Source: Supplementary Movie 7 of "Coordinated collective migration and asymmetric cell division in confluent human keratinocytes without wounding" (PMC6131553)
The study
The authors grow the human skin keratinocyte line HaCaT as flat sheets without a wound edge, make the cells quiescent by removing serum for about two days, then give serum or EGF back. They film the sheets and ask how the cells move and divide.

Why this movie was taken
It belongs to a pair of live recordings (Movies 6 and 7) of integrin α6, a cell-matrix adhesion protein, labelled with a fluorescent antibody. Movie 6 shows cells seeded at low density; this one appears to show the crowded sheet. Red should be the anti-integrin α6 antibody (Alexa647 in Movie 6) and green the nuclei, labelled with fluorescent histone H2B (mCherry-tagged in Movie 6, so green would be a display colour). The full legend of this movie was not available, so the exact labels, the serum treatment and the time since stimulation are inferred. Single panel, printed clock from 0 to 21 min, 22 frames, about 1 min apart. No scale bar is visible.

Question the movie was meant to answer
Where is integrin α6 located in living cells of the sheet, and does its distribution have any relation to how the cells move?

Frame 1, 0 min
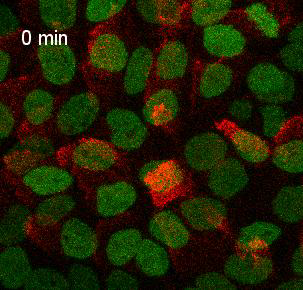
The system is a crowded sheet of HaCaT keratinocytes, in which each cell must hold its substrate and its neighbours while still being able to move. Integrin α6 normally pairs with β4, or sometimes β1, to bind laminin at the cell base. With β4 it builds hemidesmosomes, which anchor stationary keratinocytes; in migrating keratinocytes the same receptor is redistributed and can help guide movement. The movie asks whether α6 gathers at one side of a cell, and whether that side leads or trails as the cell moves.

At this moment the sheet has no visible free edge, and H2B-labelled nuclei lie close together, some touching or overlapping. Most are smooth interphase ovals; one narrow, unusually bright nucleus at the upper edge may hold condensed mitotic chromatin. Integrin α6 differs strongly from cell to cell. A few cells carry dense patches, often to one side: one spindle-shaped cell concentrates α6 in a tapered process beyond its nucleus, and another has a broad wedge across and beside its nucleus. Many neighbours show little. This suggests individually polarised adhesion, but uneven antibody access in a packed sheet, or differing focal height, could contribute. A still frame cannot tell front from rear.

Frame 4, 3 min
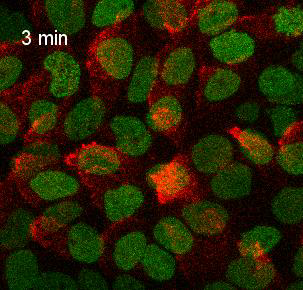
The sheet is moving: most keratinocytes carry their nuclei the same general way, about a fifth of a nuclear diameter in three minutes, while those at the lower right hardly advance in that direction. This unevenness argues against stage drift alone, though drift may contribute. At upper left, one nucleus turns from smooth to coarsely mottled by 2 min and becomes indented, probably as chromosomes condense in prophase. Another indented nucleus keeps its texture and is probably squeezed by neighbours.

Integrin α6 now has a tentative link to direction. In the spindle-shaped cell, the α6-rich process shortens toward the advancing nucleus, as a retracting rear would. The cell left of the wedge-bearing cell similarly draws in its trailing α6 lobe, and another keeps an α6 crescent behind its nucleus. Probably actomyosin pulls these rears in as matrix bonds release or slide. The pattern is not universal: the wedge lies partly ahead of its nucleus, and a slower cell below it loses a forward-pointing α6 tail. The α6 signal also rises across the whole field while H2B does not, so brightening alone may reflect antibody binding or focus rather than recruitment.

The narrow bright nucleus travels farthest and broadens, yet stays ragged and intense, as a metaphase plate turning its face toward us would.

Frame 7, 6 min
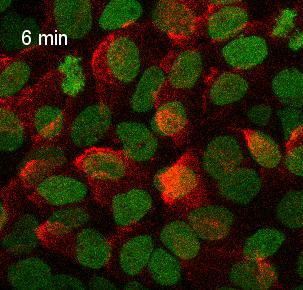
One keratinocyte at upper left passes from prophase into prometaphase during these three minutes. Its indented, mottled nucleus becomes a ragged chromosome mass by 4 min, a C-shaped array by 5 min and a compact, bar-like but still ragged group by 6 min. The envelope has therefore probably broken down, letting spindle microtubules gather the chromosomes toward a plate that has not yet settled. At the upper right edge, another cell's single mass of condensed chromatin becomes two parallel bars between 5 and 6 min, so its sister chromatids have probably separated in anaphase.

Around them the sheet keeps moving, and rear α6 gains support. The spindle-shaped cell's α6-rich tip advances more than its nucleus, leaving a faint thread, probably a retraction fibre; stage drift cannot explain that shortening. Left of the wedge-bearing cell, the beaded trailing α6 smooths into a rim, and a cell near the dividing one sharpens its α6 into a crescent behind its nucleus. The wedge remains an exception.

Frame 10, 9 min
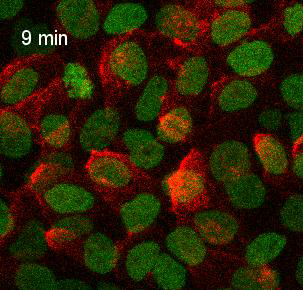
The retracting-rear pattern now recurs in three cells. In the spindle-shaped keratinocyte, the α6-rich process shortens to a blunt cap close behind the nucleus. The cell left of the wedge-bearing one pulls its rear corner inward, and a lower-left cell blunts its tapered α6 tip. Each tip advances slightly farther than its own nucleus, which shared stage drift cannot produce. Actomyosin contraction probably draws in these rears while α6 stays concentrated there, perhaps sliding or recycling as bonds release. In the wedge-bearing cell, α6 thins over the nucleus yet remains strong in side projections, so it still does not fit a simple rear cap.

The upper-left dividing cell remains in probable prometaphase: its chromosomes stay ragged and notched, in a group too broad to be a settled plate seen edge-on. At the upper right edge, the two chromatin bars move farther apart and one leaves view; the other becomes a smoother, broader oval, as expected when anaphase passes into telophase.

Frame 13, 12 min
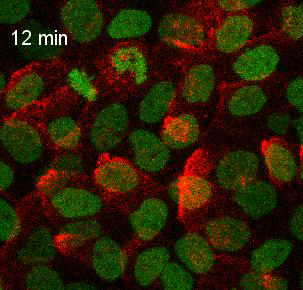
A second keratinocyte, just ahead of the first dividing cell, enters mitosis. Its nucleus turns coarsely mottled by 10 min, then notches into a ragged C of chromosomes by 12 min, suggesting envelope breakdown and prometaphase. Its α6 crescent, which trailed the nucleus until 9 min, breaks up into diffuse speckles over the same minutes. In other cells, CDK1–cyclin B1 at mitotic entry triggers kindlin loss and focal-adhesion disassembly (PMC9106588); something similar may loosen α6 here, though rounding could also lift α6 out of focus. The first dividing cell now packs its chromosomes into a narrow bar, probably a metaphase plate seen edge-on.

The wedge-bearing cell begins to fit the rear pattern: it loses α6 on its leading flank, while its α6-rich process lags and lengthens behind the advancing nucleus, bringing the bulk of its α6 from ahead of the nucleus to just behind it. The slow cell below speeds up as its faint α6 shifts toward the trailing side, though neighbours may contribute to that signal. The left neighbour draws its rear corner into a knob, and the spindle-shaped cell's cap simply keeps pace.

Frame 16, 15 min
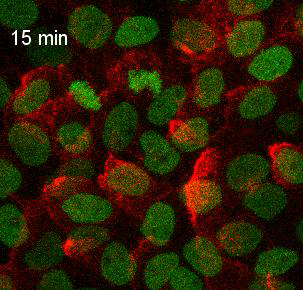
The sheet speeds up, its nuclei advancing about a quarter faster than in the previous three minutes, and several now outrun their α6. In the cell left of the wedge-bearing one, the nucleus leaves the rear margin behind, and the knob opens into two α6-rich corners with a shallow concave edge between them. The corners probably hold as lingering matrix attachments while tension bows the membrane between them. A keratinocyte just above joins the pattern: its α6 patch thins over the nucleus and stands out more at the trailing corner. The wedge-bearing cell's nucleus also moves on faster than its α6, the bulk of which now clearly lies behind. In the spindle-shaped cell, which does not stretch, the cap spreads into a crescent around the rear. Shared drift could add to the speed but not to these separations.

The first dividing cell holds its bar for about three minutes, supporting metaphase. By 15 min the bar looks broader, from plate tilt or perhaps the start of anaphase, but no gap separates chromatids. The second cell's chromosomes rearrange from a C into a tighter arch, still prometaphase, with diffuse α6 around them, mostly behind.

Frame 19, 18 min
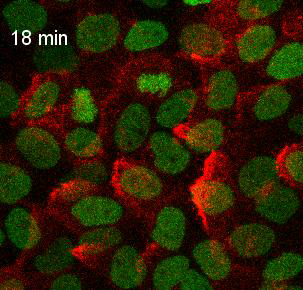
The keratinocytes keep up their faster advance with α6 behind them, and the wedge-bearing cell fits this pattern better still: its nucleus moves ahead of the dense α6, leaving a bright trailing margin with processes on both flanks. In the cell just above, the nucleus also outruns the α6 patch, which becomes a compact knob behind it, and a lower-left cell draws its rear into a point. In the cell left of the wedge-bearing one, the lower rear corner keeps pace with the nucleus while the upper corner lags, so the concave rear straightens into a smooth α6 band. Unequal release of the two corners could explain this, with one attachment yielding while the other still holds.

The first dividing cell rotates its chromosome plate without separating chromatids, so the broadening at 15 min was probably plate tilt, not anaphase. Its chromosomes shift across the line of migration rather than forward with the neighbours, so this cell has either left the common course or moved its spindle within itself. The second gathers its arch into a nearly complete plate, with a few chromosomes still protruding; α6 remains diffuse around it.

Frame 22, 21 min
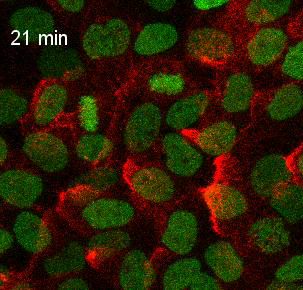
The rear-α6 pattern holds to the end, and these keratinocytes still change shape out of step. In the cell just above the wedge-bearing one, the nucleus outruns its α6 knob and draws it into a tapered tail. The lower-left cell does the opposite: its pointed rear shortens to a knob, as expected if adhesions yield and actomyosin pulls it in. In the wedge-bearing cell, α6 narrows into a trailing rim of two concave arcs that meet at a lagging point, suggesting tension between attachments. Location and motion agree; whether α6 steers or merely trails cannot be decided here.

The second dividing cell gathers its protruding chromosomes into a compact plate, probably metaphase, which travels with its neighbours, while the first cell's edge-on plate advances about half as far, with no chromatid separation. Mitosis therefore does not uniformly halt displacement. Two more nuclei change by 21 min: one at lower right becomes coarsely clumped, and a large one at upper left turns mottled and deeply notched. Both are probably in prophase, so more cells are joining this run of divisions.

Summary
This crowded keratinocyte sheet migrates without a visible free edge. Most cells advance the same general way throughout, though unequally, and the sheet speeds up by about half between the first and last minutes, with most of the gain after 12 min. Drift could add to this shared motion but cannot explain how nuclei and rears of single cells separate. At first the α6 pattern is mixed; later the cells with the clearest patches carry them mainly behind the nucleus. The spindle-shaped cell shortens its α6-rich tail into a cap between 0 and 9 min. The wedge-bearing cell begins with α6 partly ahead of its nucleus, brings it behind by 12 min and forms a trailing rim by 21 min. Probably matrix bonds hold the rear until actomyosin contraction or bond release lets it follow.

Division proceeds within the moving sheet. One cell enters prometaphase by 4 min and reaches a probable metaphase plate by 12 min, keeping it to the end. A neighbour enters prometaphase by 12 min and forms a plate by 21 min, after its α6 crescent has dispersed. Another at the upper right edge enters anaphase at about 6 min. Two more nuclei are probably in prophase at 21 min.

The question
The movie answers partly. Integrin α6 is uneven between cells; where it is concentrated, it often forms a cap, crescent or tail at the rear relative to nuclear movement, more consistently later. The spindle-shaped cell shows this at 0, 6 and 12 min; the wedge-bearing cell and its neighbours show it best at 15 and 21 min. Exceptions include the early wedge, an early forward-pointing tail and many cells with little signal. In the companion low-density movie, cells moving in different directions also carry α6 arcs behind their nuclei while a speck between them stays still, so this arrangement does not require crowding or drift. Location therefore correlates with direction, but the movie cannot show whether α6 steers, anchors or merely trails. Cell fronts are unlabelled, crowding makes some α6 hard to assign to one cell, and antibody access, focal height or antibody effects on adhesion could influence the pattern. The α6 signal rises across the field in the first minutes, so brightness alone is not recruitment. Without a scale bar or full legend, absolute rates remain uncertain.

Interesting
1. The second dividing cell disperses its α6 crescent between 9 and 12 min, yet a loose speckled arc still lies behind its plate at 21 min. Mitosis may dismantle adhesions while retaining some polarity. Confidence is low to moderate, from one cell. Confocal stacks with tagged α6, β4 and a membrane marker, followed through cytokinesis, would test this.

2. Two neighbours enter prometaphase about 8 min apart, a third cell is in anaphase, and two more look prophase-like at 21 min: five of the few dozen cells in view. Serum release could have synchronised them, or neighbours might influence timing. Confidence is low because numbers are small and the treatment is inferred. Larger fields with FUCCI reporters and spatial statistics would distinguish these.

3. As the sheet speeds up, α6 moves behind the nucleus in the wedge-bearing cell and the cell above it, and probably in the cell below, while the rears stretch and shorten out of step. Rear α6 may build up as cells gain speed, with local adhesion and tension setting release timing. I am fairly confident of the shift in the first two cells, less of its cause. Traction microscopy, myosin inhibition and laser cutting of trailing corners would test it.

